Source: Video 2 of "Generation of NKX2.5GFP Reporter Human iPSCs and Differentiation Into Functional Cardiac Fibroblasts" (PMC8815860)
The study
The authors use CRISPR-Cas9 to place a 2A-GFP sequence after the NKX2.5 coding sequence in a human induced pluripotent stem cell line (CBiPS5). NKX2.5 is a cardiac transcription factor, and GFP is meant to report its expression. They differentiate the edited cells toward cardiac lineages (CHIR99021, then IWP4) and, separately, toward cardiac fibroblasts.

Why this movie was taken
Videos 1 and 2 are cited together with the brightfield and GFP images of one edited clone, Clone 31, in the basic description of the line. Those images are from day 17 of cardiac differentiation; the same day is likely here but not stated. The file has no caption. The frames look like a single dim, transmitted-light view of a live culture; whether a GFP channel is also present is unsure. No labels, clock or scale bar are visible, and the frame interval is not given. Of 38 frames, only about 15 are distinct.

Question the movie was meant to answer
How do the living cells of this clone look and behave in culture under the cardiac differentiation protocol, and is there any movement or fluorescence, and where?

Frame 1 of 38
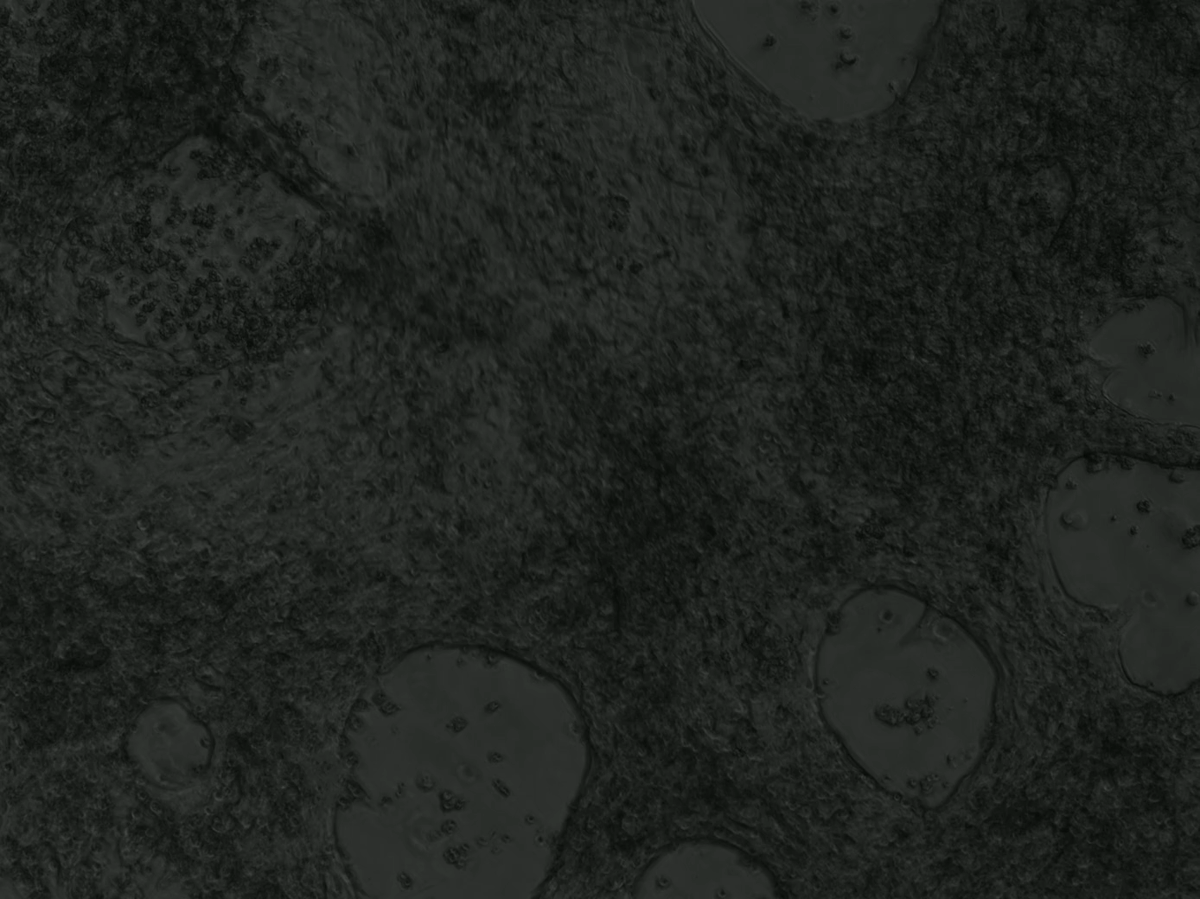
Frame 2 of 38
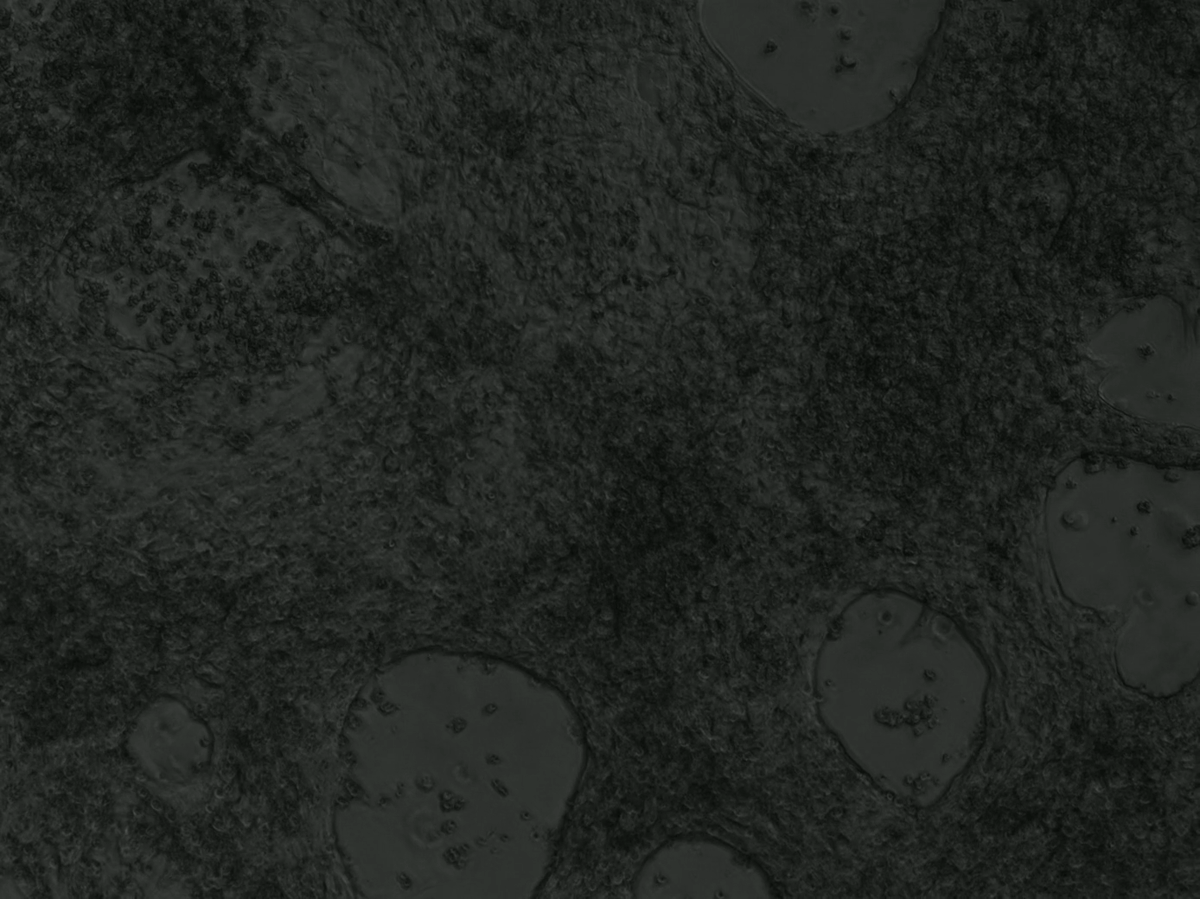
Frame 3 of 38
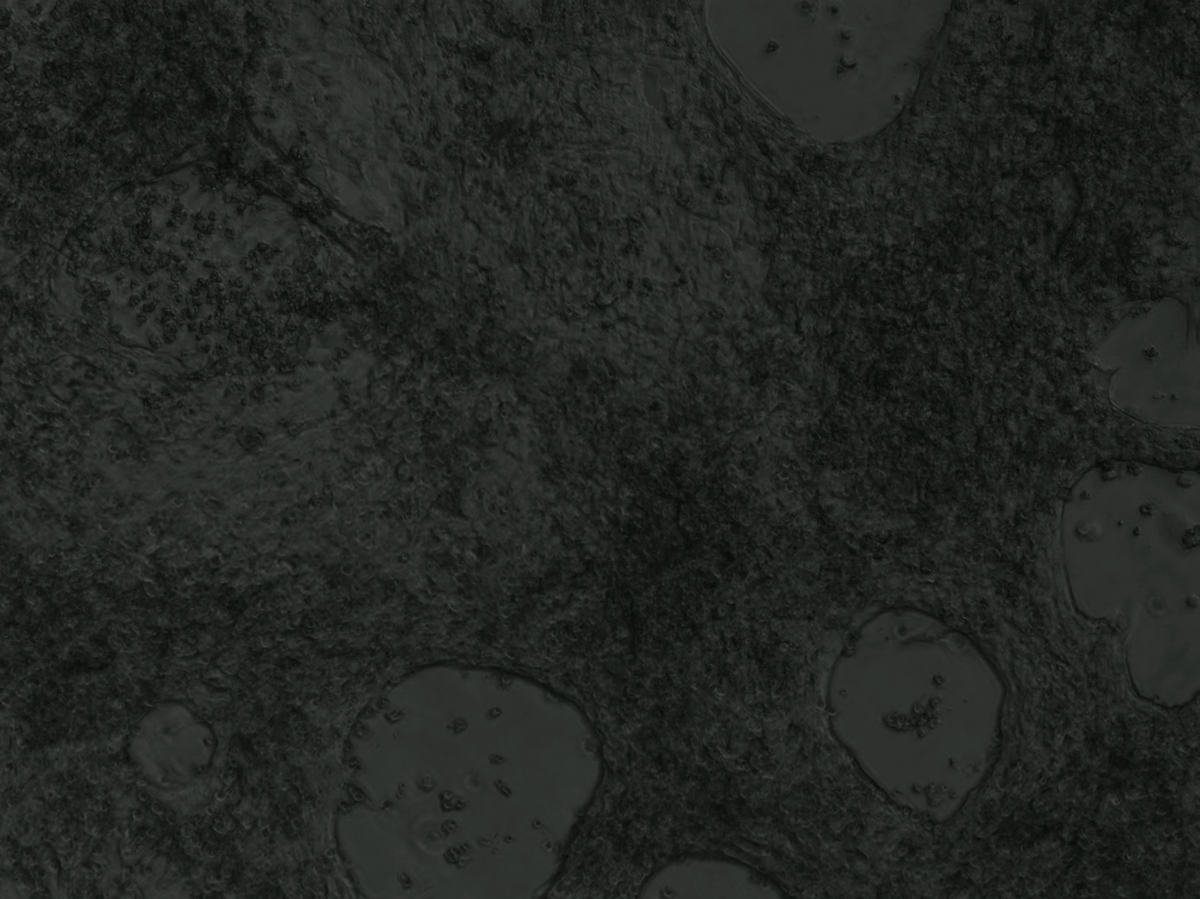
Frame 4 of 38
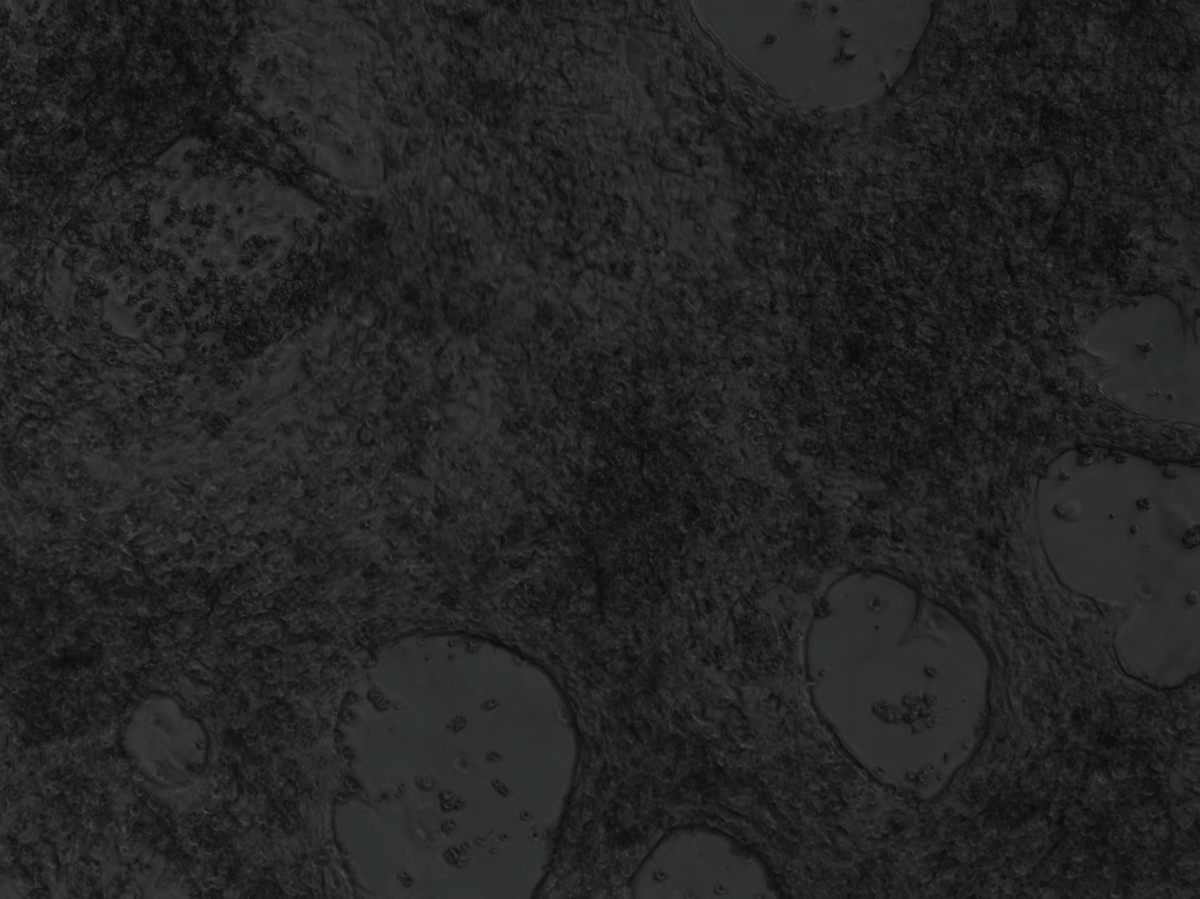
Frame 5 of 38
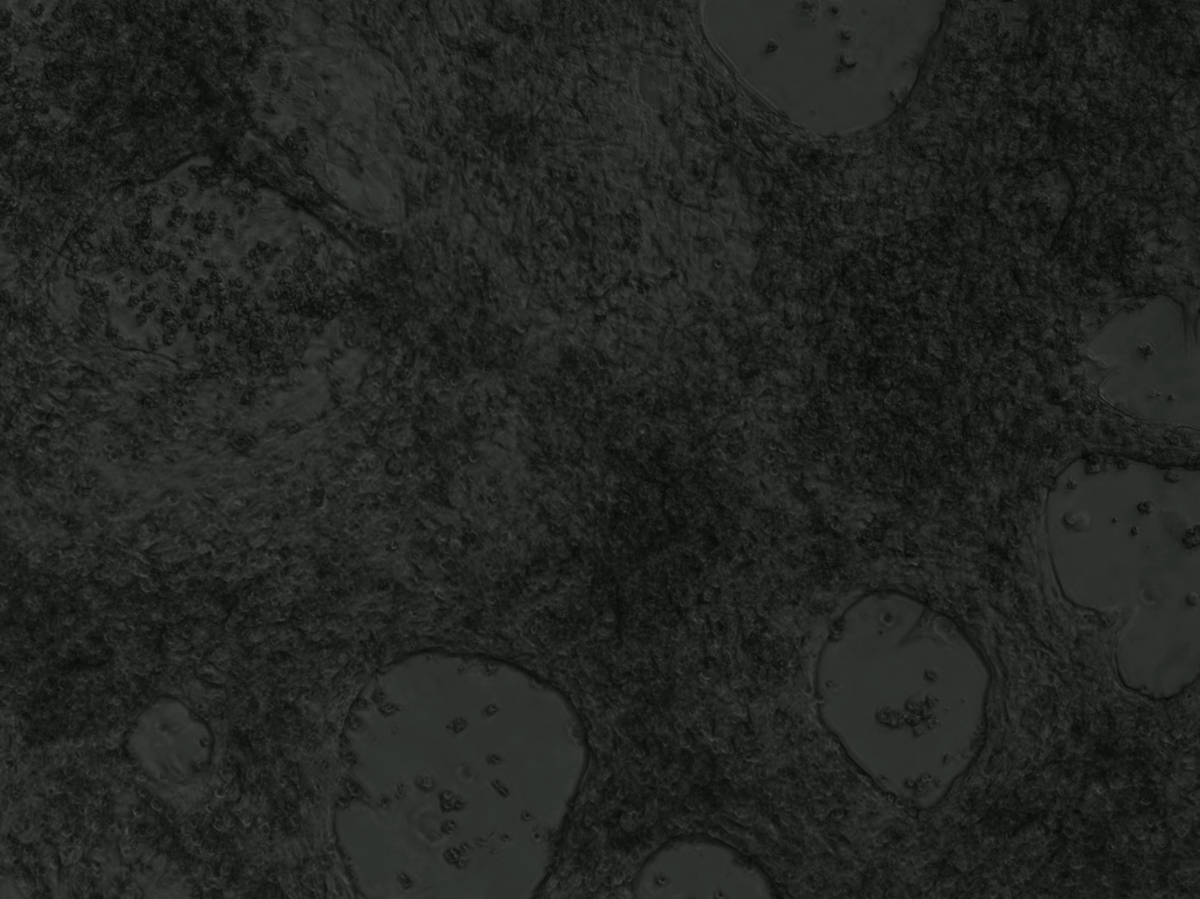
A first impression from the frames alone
The late-moving tissue may be a local patch, not the far end of a wave crossing the sheet. The summary treats the oval's late far rim as a lag growing away from the strand. Read by eye from the sheets, the left edge of the right-hand opening lies even farther right but keeps time with the oval's LEFT rim: both are at their upper-left extreme in frame 4 and near their lower-right extreme in frame 3. Only the oval's right and lower rims are late, with extremes around frames 10/13 and 3/6/9. When the right-hand opening's edge is at about the same place (frames 2, 8 and 12), the oval's right rim is clearly farther left in 2 and 8 than in 12. The neck between the two openings therefore narrows and widens each beat, perhaps by a fifth. A simple upper-left to lower-right spread does not predict this. I infer either a later-contracting group of cells at that neck, a top-to-bottom delay (the two edges sit at different heights), or slow viscoelastic relaxation of thin, rim-aligned tissue. Any of these would change where to look for the source.

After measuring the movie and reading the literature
Late sideways swing in a beating heart-cell sheet
In one field of beating human stem-cell heart cells, the whole lower-right part, not just one hole's rim, finishes its sideways swing almost a tenth of a beat late while its up-and-down swing is only slightly late, so a broad change in the path of motion fits better than a late patch at the neck; the cause is untested.

What cannot be settled comes first. This is one field of one culture, with no calcium, voltage or contraction block and no known frame interval, so neither cause nor direction of travel can be proved. A test I had counted in favour of two separate pulls failed: a simulated travelling delay gives the same two-component split as the data.

The first reader saw the right rim of an oval opening running late, while the left edge of the next opening kept time with the oval's left rim, and inferred a late patch at the neck. The core contrast is real. With the 38 frames folded on a 2.81-frame period, the oval's right rim lags its left rim horizontally by 0.092 beat and the upper edge of the next opening by only 0.013. The tracking fit recovers injected delays of that size. A GFP recording of the same field gives 0.088 and 0.007.

The localisation is not supported. The lower lobe of that same opening and the tissue to the lower-right frame edge are also late, and the change is smooth. Most of the field fits a simple upper-left to lower-right delay: a plane explains 91-94% of the lag variation in either axis and either movie, and 138 of 161 sites in four other regions have the same lag on both axes within 0.02 beat. The lower right is the exception: horizontal lag exceeds vertical there at 29 of 29 sites, and at 27 of 28 in GFP. These sites overlap and are not independent, but one shared time delay cannot produce that difference. The tissue follows a loop.

The neck's apparent narrowing by a fifth is a horizontal offset between points at different heights. Actual distances change by 3.2-5.5% as the joining lines turn. The neck deforms little and tends to be larger when four other sites are smaller, but only by about two standard errors and with unstable peak timing. Passive stretch is therefore a suggestion. The lower-right area does not shrink later than the centre, which speaks against a separate late contraction.

I favour a smooth spread plus direction-dependent mechanics in the lower right, about 60%. The source figures and text examined and the supplement's text do not analyse motion in this clone. The nearest paper opened, PMC9299844, already shows locally different contraction timing without matching electrical differences. What remains new is small: the axis-specific lag around natural holes in one field.

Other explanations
(a) Late-contracting cells confined to the neck. For: neck strain sign differs from four other sites, about 2 s.e.. Against: lateness reaches the lower-right frame edge, 29 of 29 sites; the neck deforms little. About 5%.
(b) Smooth upper-left to lower-right spread alone. For: plane R2 0.91-0.94 on both axes in both movies; 138 of 161 and 126 of 160 sites outside the lower right agree between axes; the simulated delay reproduces the component split. Against: the lower-right axis difference. About 15% as the whole account, and likely the main background pattern. The right-hand opening's upper edge does not refute a spread, since it is not the farthest point on the gradient.
(c) Slow viscoelastic relaxation of aligned rim tissue. For: bright-field-bright neck (87th percentile) and lower GFP (22nd percentile), low strain. Against: the right rim is late at both extremes (0.23 and 0.76 vs 0.15 and 0.67). About 10%.
(d) Separate later contraction of the whole lower-right region. For: broad lateness. Against: its area does not shrink later (minimum phase 0.57-0.58 vs 0.53-0.60 in centre and oval-left, three- and four-harmonic fits). About 8%.
(e) Row readout (rolling shutter). Against: oval left (y=680) and right (y=690) rims differ by 0.09; axes differ in one patch. Could add to vertical gradients. About 2%.
(f) Aliasing. At 2.8 frames/beat the true order may be reversed, making late early. Faster shortening than lengthening (0.0036 vs 0.0022 per 0.01 beat) favours the order used, without proving it. It changes direction, not the spatial contrast.

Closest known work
Nearest opened: PMC9299844 (passages read). hiPSC-cardiomyocyte monolayers on rigid surfaces show locally different, multiphasic contraction despite identical action potentials; a model has strong cells shortening while weak neighbours are stretched. Same: local motion timing that need not be electrical. Different: local patchiness and peak number, where here the field is smooth. Left as new: only the lower-right horizontal/vertical lag difference around natural holes, in one field.
PMC7511828 (passages read): motion vectors with field potentials; excitation spread one way while contraction began at multiple sites and relaxation began centrally, with passive stretch suggested. Same: motion timing and direction need not follow conduction. Different: 150 Hz imaging with electrodes; no holes described in the passages read.
PMC6610482 (abstract opening only; not opened): geometric patterning disturbs conduction; a lead for an electrical rival.
PMC9541716 (abstract opening only; not opened): blebbistatin and stretch-channel block in murine cultures; a method lead.

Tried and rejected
Component analysis as proof of two pulls: rejected, since a simulated travelling delay gives the same result. Neck strain timing: bootstrap shows the fitted peak and trough phases are unstable, so only a weak sign difference is kept. Late contraction of the lower-right region was looked for in area strain and not found. Brightness segmentation of the oval leaked. Strand and left big-opening trackers were unreliable. In GFP, far lower-right single-point trackers (waveform r 0.71-0.89) and two neck distances (residuals 2.8 and 3.8 px) were noisy and not relied on. Strain correlates weakly with GFP (rho 0.22), so nothing is claimed about NKX2.5. Lower-left of the oval, 9 sites, shows no excess horizontal lag (0 of 9), against extending the effect to the whole lower field.

